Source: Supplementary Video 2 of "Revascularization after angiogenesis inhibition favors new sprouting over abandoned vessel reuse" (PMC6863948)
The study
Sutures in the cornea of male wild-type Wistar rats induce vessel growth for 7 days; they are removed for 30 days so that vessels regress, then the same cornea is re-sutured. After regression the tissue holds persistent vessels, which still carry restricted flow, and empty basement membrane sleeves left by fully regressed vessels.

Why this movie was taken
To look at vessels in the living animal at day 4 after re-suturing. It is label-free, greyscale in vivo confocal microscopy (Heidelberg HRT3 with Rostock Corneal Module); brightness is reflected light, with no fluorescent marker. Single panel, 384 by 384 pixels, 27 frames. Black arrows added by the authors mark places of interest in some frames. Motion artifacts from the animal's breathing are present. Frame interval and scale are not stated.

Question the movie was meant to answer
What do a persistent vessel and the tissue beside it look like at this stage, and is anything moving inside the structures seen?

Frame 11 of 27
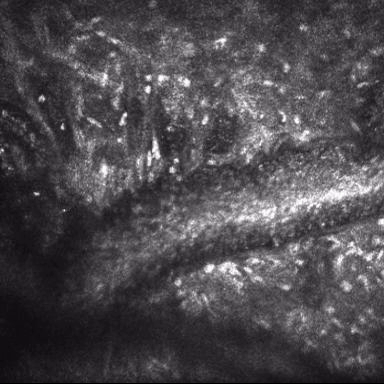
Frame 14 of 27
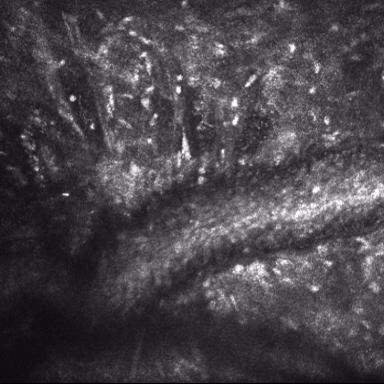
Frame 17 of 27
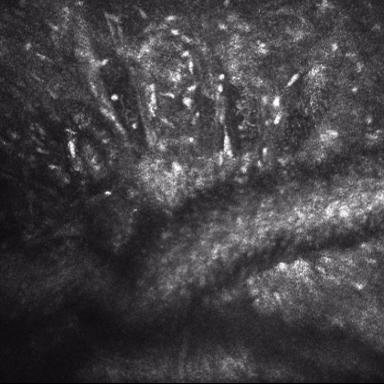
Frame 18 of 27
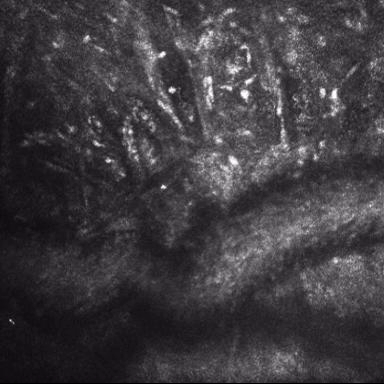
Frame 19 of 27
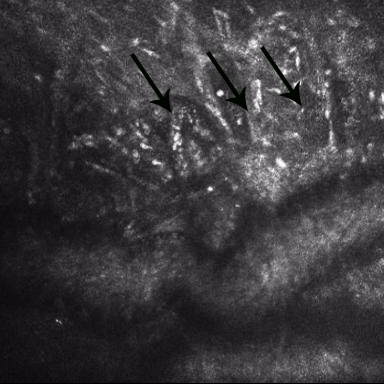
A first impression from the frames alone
Neighbouring sprouts differ: the loop's contents are replaced while the cells in the next track stay put. Seen: the loop's bright bodies are repacked frame to frame (clearest in frames 18-22), while the tissue island between its limbs and the two compact cells in the neighbouring track keep their places. The same frames serve as an internal control for focus and eye motion. Known: a channel carries through-flow only if it has both an entry and an exit. Inference: day-4 relapse sprouts may become perfused once they close into loops, while blind neighbours hold trapped cells. The junctions with the main vessel are not seen, so the cause is open.

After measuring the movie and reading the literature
Blood moves in one sprout, not its neighbours
In one clip of a re-inflamed rat cornea, a single looped side branch swaps its contents between frames like a vessel carrying blood cells, while three dark channels beside it, which the authors also mark as new sprouts, show no moving cells.

What cannot be tested comes first. The movie has no dextran, no marker and no resolved junctions, so why one branch carries moving cells and its neighbours do not stays open. The count is one loop and three tracks, at one site.

Four days after re-suturing, a wide persistent vessel carries fast flow beside structures the authors call new sprouts. The first reader saw one of them, a loop, change its contents while cells in the next dark track stayed put. The pixels bear this out. I registered the frames on the surrounding tissue and asked how well each region matches itself in the next frame. In frames 13-18, before any arrows are drawn, the loop's limbs and arch match at 0.45-0.52, against 0.93 for the tissue island between them and 0.96 for the neighbouring track; the main vessel gives 0.23. None of 150 stromal patches is below 0.74. Dimness is not the cause: eight dim stromal patches are all at 0.78 or more, and the track's background, without its two cells, is at 0.84. Those two cells stay within about 1.5 pixels. The other two tracks asterisked in Fig. 4e are at 0.87 and 0.89.

Some results weaken this. The loop never falls to the main vessel's level, one lower-limb pair reaches 0.76, and the track background drops to 0.55 in one long-lag pair and lower where the arrowhead covers it. An earlier sliding-window version separated loop from stroma poorly. In Supplementary Video 1 the expected contrast, vessel changing and sleeve not, is clean in only one of seven frame pairs.

Seen, then: exchange of contents in the loop, none of moving cells in the three tracks. Inferred: the loop is perfused with blood cells; the map of change traces it nearly to the main vessel. Whether the tracks are blind sprouts, plasma-filled sprouts, lymphatic channels or clefts is unknown, and the loop may be an older persistent vessel, as loops are common among these.

The paper says that some flow and cells are visible in the sprouts and draws flow entering a blind new sprout (Fig. 9d). Its still in Fig. 4e, which looks like frame 17, marks the static tracks and not the loop. I found no sprout-by-sprout comparison. That sprouts connect and then carry flow is established, though extending mouse sprouts were often tracer-filled. What is left as new is one measured example. Dextran, then CD31, collagen IV and LYVE-1 staining of the same site, would settle it.

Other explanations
1. Focus or eye motion. Against: island between the limbs 0.93, track 0.96 in the same frames. Under 3%.
2. Low contrast or noise. Against: 0 of 150 stromal patches fall to the loop's values; 8 of 8 dim ones are at 0.78 or more. Under 3%.
3. To-and-fro movement in a blind bent sac, not through-flow. For: unknown frame interval, no direction measurable. Against: both limbs and arch equally renewed. About 10%.
4. The loop is a small pre-existing persistent vessel, not a new sprout. For: persistent vessels in this model are often loops (Fig. 3f,g; Supplementary Fig. 2; Fig. 2c) and no earlier image of this site is shown. Against: authors' arrow and legend call it new. About 25%; compatible with perfusion.
5. Dark tracks are lymphatic channels or stromal clefts. For: dark, few separate cells, no blood; no passage on lymphatics found in the paper. Against: authors' reading; no marker either way. About 30%.
6. Tracks hold cell-free plasma with slow filling. For: reflectance cannot see plasma; extending mouse sprouts were frequently dextran-filled. Untested; compatible with what is seen.
7. Tracks are empty basement membrane sleeves. Against: sleeves here are diffusely bright, not dark (Fig. 2c; Video 1), and acellular in stains. About 5%.

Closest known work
Nearest: PMC6863948 (opened; source), same movie, flow and cells in the sprouts stated in general. Left as new: the sprout-by-sprout measurement, 1 loop changing against 3 tracks not changing, in one movie.
PMC6045577 (passages opened): mouse cornea; blind sprouts connect to establish perfusion, the same principle; differs in that extending sprouts were frequently dextran-filled.
PMC4457864 (passages opened): model paper; sprouts fuse into a closed loop, then blood flow starts, citing rabbit cornea and mouse eye; same principle, not relapse tissue.
PMC4999823 (passages opened): same laboratory's rat suture model; pruned sprout tips non-perfused on in vivo examination; regression, not relapse. Cites Peebo 2010 on lymph vessels by IVCM in unlabelled cornea: a lead, not opened.
PMC3197633 (passages opened): corneal lymphatics by two-photon; cells inside move at up to 224 um/min; bears on rival 5.

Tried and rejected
Whole-frame phase correlation too coarse because of breathing; replaced by template registration and local shift search. Sliding-window comparison was contaminated by arrows and separated weakly; redone on arrow-free frames. Track background in frames 18-22 discarded because of the arrowhead. Six of 7 pairs in Video 1 uninformative. The site at the tip of the third arrow (0.94) is static but looked like stroma with cells, so it was not counted as a track. Flow speed and direction not attempted: contents are renewed within one interval of unknown length. Two searches and one review gave no paper describing lymphatics in IVCM.

